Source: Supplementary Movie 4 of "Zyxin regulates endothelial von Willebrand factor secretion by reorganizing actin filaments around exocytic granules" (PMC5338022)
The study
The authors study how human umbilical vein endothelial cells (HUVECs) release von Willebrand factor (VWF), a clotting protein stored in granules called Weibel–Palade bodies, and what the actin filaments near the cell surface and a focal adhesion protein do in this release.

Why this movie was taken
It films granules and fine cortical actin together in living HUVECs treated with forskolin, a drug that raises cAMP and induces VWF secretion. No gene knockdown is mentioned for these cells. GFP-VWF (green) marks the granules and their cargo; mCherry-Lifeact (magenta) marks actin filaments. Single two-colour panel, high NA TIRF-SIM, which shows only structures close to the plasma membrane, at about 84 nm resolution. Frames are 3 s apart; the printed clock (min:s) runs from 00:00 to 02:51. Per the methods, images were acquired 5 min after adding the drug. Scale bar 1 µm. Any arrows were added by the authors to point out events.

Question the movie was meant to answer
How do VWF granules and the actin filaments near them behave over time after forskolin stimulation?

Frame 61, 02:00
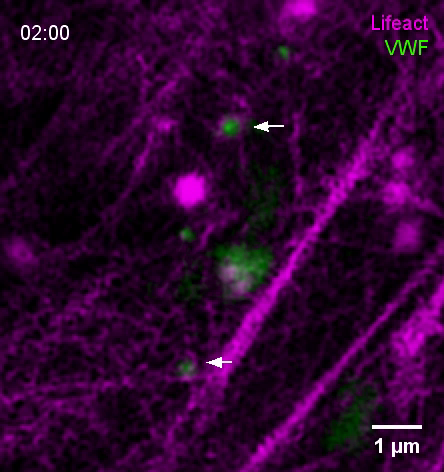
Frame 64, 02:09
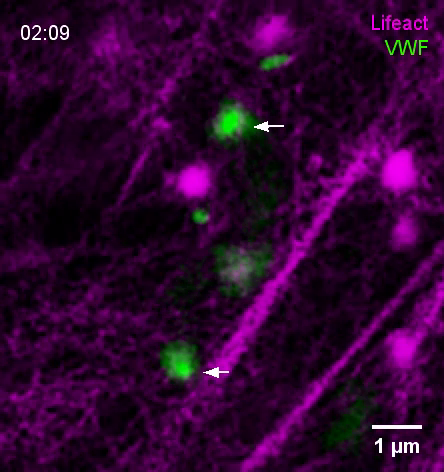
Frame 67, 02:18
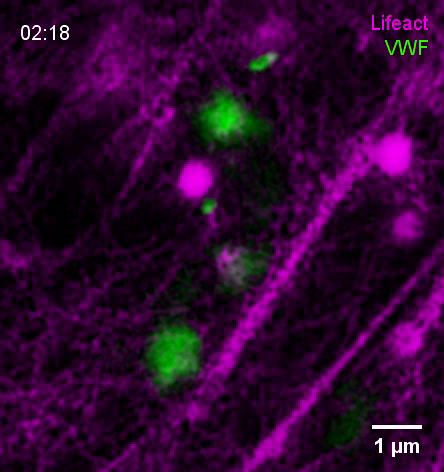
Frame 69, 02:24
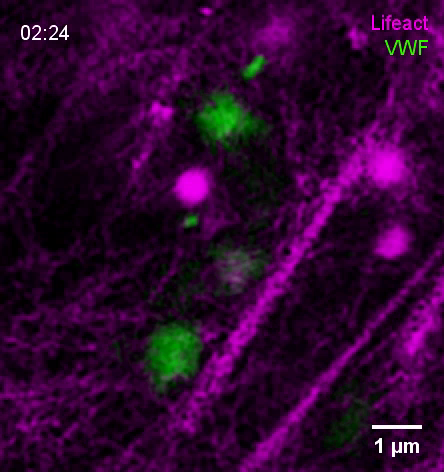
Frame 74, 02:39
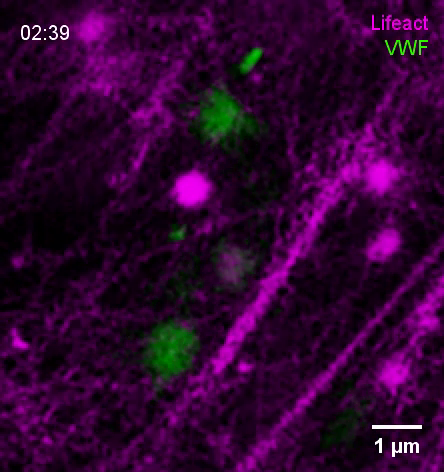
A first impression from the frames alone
Actin repeatedly condenses and disperses on a spent release site. Seen: after the VWF has spread, Lifeact condenses at 02:00–02:03, 02:15–02:21, 02:27 and 02:48–02:51, with haze in between. The last spots are about 0.4 µm, far smaller than the original cloud, and no hollow ring comes first. Known: coats usually described around secretory granules assemble before or during expulsion. Inference: leftover granule membrane may keep an actin nucleator and drive pulsed actin, perhaps during compensatory retrieval.

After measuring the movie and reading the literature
Flickering actin patch at one emptied granule site
At 1 of 5 sites where a clotting-protein granule emptied, an actin patch brightened and flickered for about a minute, but similar flickering patches arise elsewhere in the same cell, so a link to leftover granule membrane is untested.

The test this claim needs most, a membrane marker at many spent sites, cannot be run here, and the control that could be run came out against it: VWF-free cortex flickers comparably. The count is 1 of 5 release sites.

Endothelial cells empty rod-shaped Weibel-Palade bodies by fusing them with the surface; many fusions recruit an actin ring or coat for about 20 s that helps expel VWF. The first reader saw actin gather and scatter repeatedly where VWF had already spread.

The actin is there. Frames 41-60 are a frozen time point. VWF bursts at 01:51. Lifeact, 23 at that moment, reaches 66 at 02:00 and 132 at 02:21, falls to 48 at 02:30 and returns to 101 at 02:48. Spots are about 0.3-0.5 µm wide in a 1 µm cloud. Bleed-through, saturation and field brightness do not explain it. No hollow ring is visible at release, but Lifeact had begun to rise irregularly from 01:27, and an actin spot lay under a passing granule at 01:30.

What fails is specificity. 8.8% of VWF-free windows gain as much actin, which implies about 37% for at least one of five sites (inference). As many peaks occur at 18 of 254 brightness-matched and 10 of 90 peak-matched pixels. A spot at (107,39), away from VWF, flickers in the same way. The patch is about 0.24 µm off the cloud centre and wanders. The peak count itself varies from 2 to 5 with the measuring region, and late frames are noisy by the authors' own account.

Other movies support only a narrower, less surprising idea: actin can return to a fused granule that still holds cargo, at 1 of 1 site in Movie 3 and 2 of 5 in Movie 2. Movie 3 also has a late small rise after its last burst, without a control. Movie 5 shows none, for only 27 s after its VWF peak. Fig. 2b plots a late Lifeact bump that the passages read do not discuss; Supplementary Fig. 4 shows no bright patch at 69 s.

Clathrin-coated retrieval on fused WPBs from 20 s (PMC5558267) makes the reader's idea possible in timing, nothing more. I give a late coat about 40%, an unrelated patch 40%, bursts from spent membrane 10%, mainly noise 10%. Seen: a fluctuating actin patch at one site. Untested: membrane identity, nucleator, retrieval and cause.

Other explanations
1. Repeated actin bursts from a nucleator on spent membrane, perhaps during retrieval (the reader's idea), about 10%. For: clathrin-coated buds occur on fused WPBs from 20 s, overlapping in time. Against: 1 of 5 sites; peak count matched by 7-11% of VWF-free pixels; rise starts before release; no membrane, clathrin or nucleator marker. The needed tests (membrane marker, inhibitors, many sites) cannot be run on these files.
2. SIM noise making a steady patch seem pulsed, about 10% as the main account. For: authors admit low signal and 'waffle' patterns in late frames; several pulses last only one frame. Against: fibres stay at 148-183 and 129-160 while the patch spans 48-132. Moving detail within the nine raw exposures was not tested.
3. Bleed-through, saturation, field brightness: excluded.
4. A roaming actin-coated compartment entering and leaving the TIRF layer is one form of the unrelated-patch account; fluctuating actin-shelled basal compartments are known in MCF-10A cells, not shown here for HUVEC.

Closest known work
Nearest opened: PMC5338022 (source, passages and figures): actin coat at fusion, and a late Lifeact bump plotted in Fig. 2b. Left as new: several fluctuations at one site after VWF has spread, without a demonstrated link to the granule.
PMC5558267 (opened, passages): clathrin-coated retrieval on fused WPBs from 20 s; pore can last over 1 min. Same site type and time window; no repeated actin pulses in the passages read.
PMC13200706 (opened, passages): ring about 20 s, forms, contracts, disassembles; longer after beta-PIX loss. Single cycle.
PMC6166140 (opened, passages): about 15-65% of fusions recruit a ring depending on agonist, so ring-free events are expected.
PMC5483015 (opened, passages): actin-shelled basal compartments in MCF-10A with sub-minute IQGAP1 fluctuations and minutes-long actin bursts. Different cell and size.
PMC4686765, PMC4359923 (search openings only, not opened): actin reassembly or coat contraction on fused granules elsewhere.
PMC3160584 (original WPB ring paper): not available.

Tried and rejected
First disk at (242,298) caught the stress fibre; recentred. In a check the peak sometimes jumped to the fibre edge near (264,280); widths there were ignored. A fixed-pixel test put the gain at the 99.7th percentile of dark pixels, but its centre had been chosen on the bright patch; the maximum-in-window test gives 8.8%. Neighbouring pixels give 3-5 peaks and the disk mean only 2 at the same threshold, so the number of pulses depends on where and how one measures. Bleed-through, saturation and field brightness rejected. Seven searches found no report of repeated actin pulses on spent WPB sites; open papers only. Movie 6 was not measured; Movies 1, 7, 8 and 9 were not opened.

